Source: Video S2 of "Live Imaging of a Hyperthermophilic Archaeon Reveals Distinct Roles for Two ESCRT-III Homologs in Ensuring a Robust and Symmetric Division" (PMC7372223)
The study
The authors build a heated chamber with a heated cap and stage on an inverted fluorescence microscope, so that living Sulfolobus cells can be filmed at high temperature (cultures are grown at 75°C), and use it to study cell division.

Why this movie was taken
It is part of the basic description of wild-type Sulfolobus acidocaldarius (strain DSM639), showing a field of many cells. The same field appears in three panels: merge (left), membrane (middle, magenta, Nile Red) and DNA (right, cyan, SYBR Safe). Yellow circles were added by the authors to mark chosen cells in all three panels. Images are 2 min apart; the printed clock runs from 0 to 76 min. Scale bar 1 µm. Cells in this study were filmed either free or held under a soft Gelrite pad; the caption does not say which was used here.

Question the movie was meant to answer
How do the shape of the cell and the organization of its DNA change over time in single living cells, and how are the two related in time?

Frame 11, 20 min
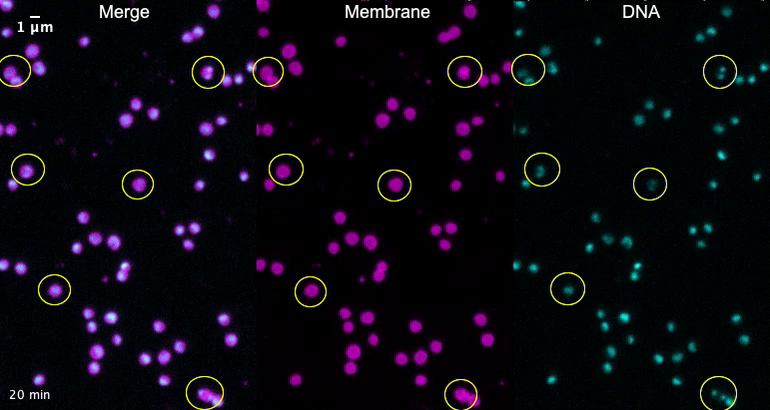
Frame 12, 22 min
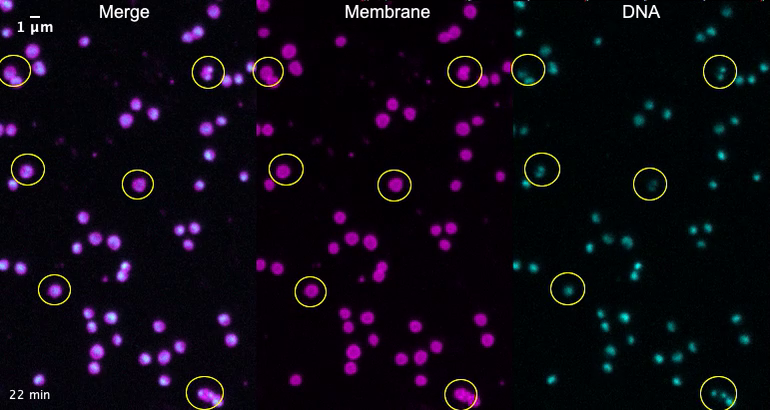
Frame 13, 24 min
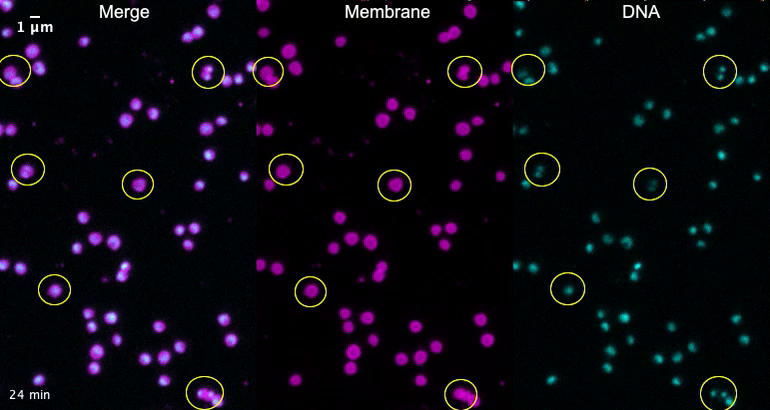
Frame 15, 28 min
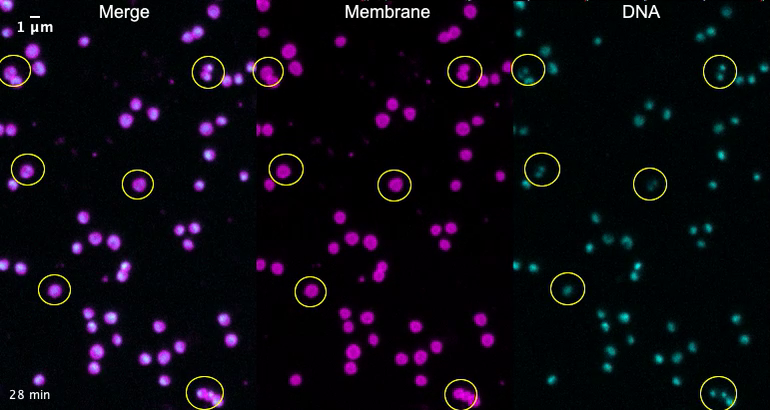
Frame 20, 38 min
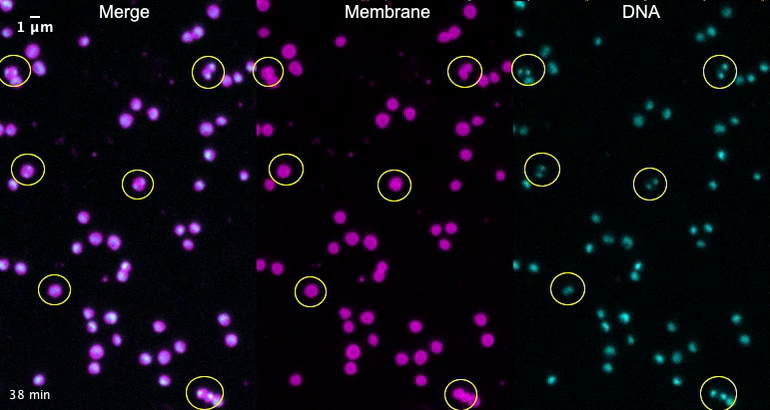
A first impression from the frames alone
Furrow timing follows nucleoid compaction more closely than first separation. The cell to the left holds a soft, loosely split pair from about 20 min but sharpens it only at about 40 min, then furrows at about 48 min. The cell below sharpens at 62 and furrows from 70 min; the upper cell splits by 12, sharpens at 18 and furrows at 20 to 22 min; the mid-field cell keeps two spots for about 12 min. The lag from first loose split varies widely (about 8 to over 25 min), while the lag from sharp nucleoids is tighter (about 2 to 12 min). Separation may therefore have two steps, a loose parting that can wait and a compaction step that comes shortly before constriction. Either compaction permits the ESCRT-III ring to constrict, or one upstream event starts both. The movie cannot distinguish these.

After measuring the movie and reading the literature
DNA parts early, then brightens as cells pinch
In four of four measured cells of this heat-loving microbe the two DNA masses first became separable 8 to 28 minutes before pinching and reached half their final brightness within about 5 minutes of it, an order the source paper already plots and a 2025 paper has examined for its cause.

A dividing Sulfolobus cell must part two genomes before its ESCRT-III ring closes between them. The first reader proposed that DNA parts in two steps and that the furrow follows the second more closely.

What this movie cannot do comes first. It has no z-stack, no ring marker and no perturbation, so cause is untested. Only four cells can be measured, so the claim about spread is not statistically established.

The order itself is there. In four of four measured cells a soft pair appears first and the DNA brightens later, around the furrow; two further circled cells agree by eye. In a measure free of cut-offs, the pair reaches half its final contrast 8 to 21.5 min before the furrow (SD 6.3), while DNA brightness reaches half its rise between 1 min after and 4 min before it (SD 2.4).

Other measures speak against a clean two-step account. Spots narrow 12 to 28 min before the furrow, no more tightly than they split; the soft stage lasts a rather even 10 to 20 min; and although 'sharp' beats 'split' in 21 of 25 cut-off pairs, only 3 pass a variance test. What is tight is brightening, which may include focus, geometry or dye access, because integrated DNA signal rises too. Video S1 seems to show the same left cell, and Video S3 has no DNA channel, so there is no independent repeat.

The source paper already states and plots this order. Its Fig. 2E classifies DNA against division start in 50 immobilised and 20 free cells; from its bars I infer lags of 15.5 (SD 6.9) and 2.9 min (SD 5.4) for splitting and compaction in immobilised cells, only a modest difference in spread. Figs S1C and S2A-B show related examples.

A 2025 paper, PMC12557731, goes further: a mobile phase of 18 ± 9 min, compaction on average 5.5 min before constriction, and dependence on ring assembly. This favours the reader's second alternative, an upstream event, and disfavours strict permission by compaction. Equating the soft pair here with that mobile phase is inference.

A possible narrowing of the cell before furrowing appears in four of four cells at half maximum, nearly vanishes with a fixed threshold, and is mixed in Video S3. I do not claim it. The observation is real in outline, under-powered in its statistics, and already in print.

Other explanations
(1) Compaction strictly permits constriction: about 5%. Against (print only): segregation after constriction has begun in ΔsegA cells; a few CdvA_ΔE3B cells partly constrict around one DNA mass. A helping role is not excluded.
(2) Arithmetic: an event nearer the furrow tends to have a shorter, steadier lag. Likely contributes; not ruled out with n=4.
(3) Tilt or focus turns a sharp pair soft: about 20%. No z-stack, and the fitted axis wanders in the soft phase. Against: lasting brightening in 4 of 4 cells with little drift in references.
(4) Rounding or focus change near furrowing concentrates the projected signal and mimics compaction: not excluded. Half-maximum membrane area falls 11 to 13% in 4 of 4 cells (controls at most 3.4%, n=26), but a fixed threshold gives only 0 to 6%. Integrated DNA signal also rises, by up to about twofold, which pure compaction would not give; dye access, focus or geometry must contribute.
(5) Dye plus pad slows division (Fig. S1F): likely stretches absolute times; does not explain the order, which Fig. 2E shows without a pad.

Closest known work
PMC7372223 (source, opened): same order and classes, timing plotted in 70 cells. Left over: only the explicit comparison of spreads.
PMC12557731 (nearest other paper, opened in parts): 15-s imaging; variable mobile phase, compaction 5.5 min before constriction (n=49), ring assembly required, SegA/SegB loss alters timing. Same two-phase reading, with much of the test the reader proposed. Differs: the first phase is mobile diffuse DNA, not a waiting loose pair, and compaction is abrupt. Nothing firm is left as new.
PMC8383144 (passages opened): DIC of cytokinesis and cell area; the passages read do not address nucleoid timing.
PMC12284271 (SegAB): search listing only, a check.

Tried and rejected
Variance test over cut-offs: direction mostly favourable (21 of 25 pairs), significance lacking (3 of 25). Spot narrowing as the compaction marker: not tight, SD 7.2. Spacing half-rise: fit failed in 2 of 4. Soft-stage duration as a variable wait: 10 to 20 min, not very variable. Video S1 as replicate: apparently the same cell. Pre-furrow shrinkage as a firm result: threshold-dependent; Video S3 cell 'a' was merged with a neighbour and unusable. Top-left and bottom cells: touch neighbours, by eye only.

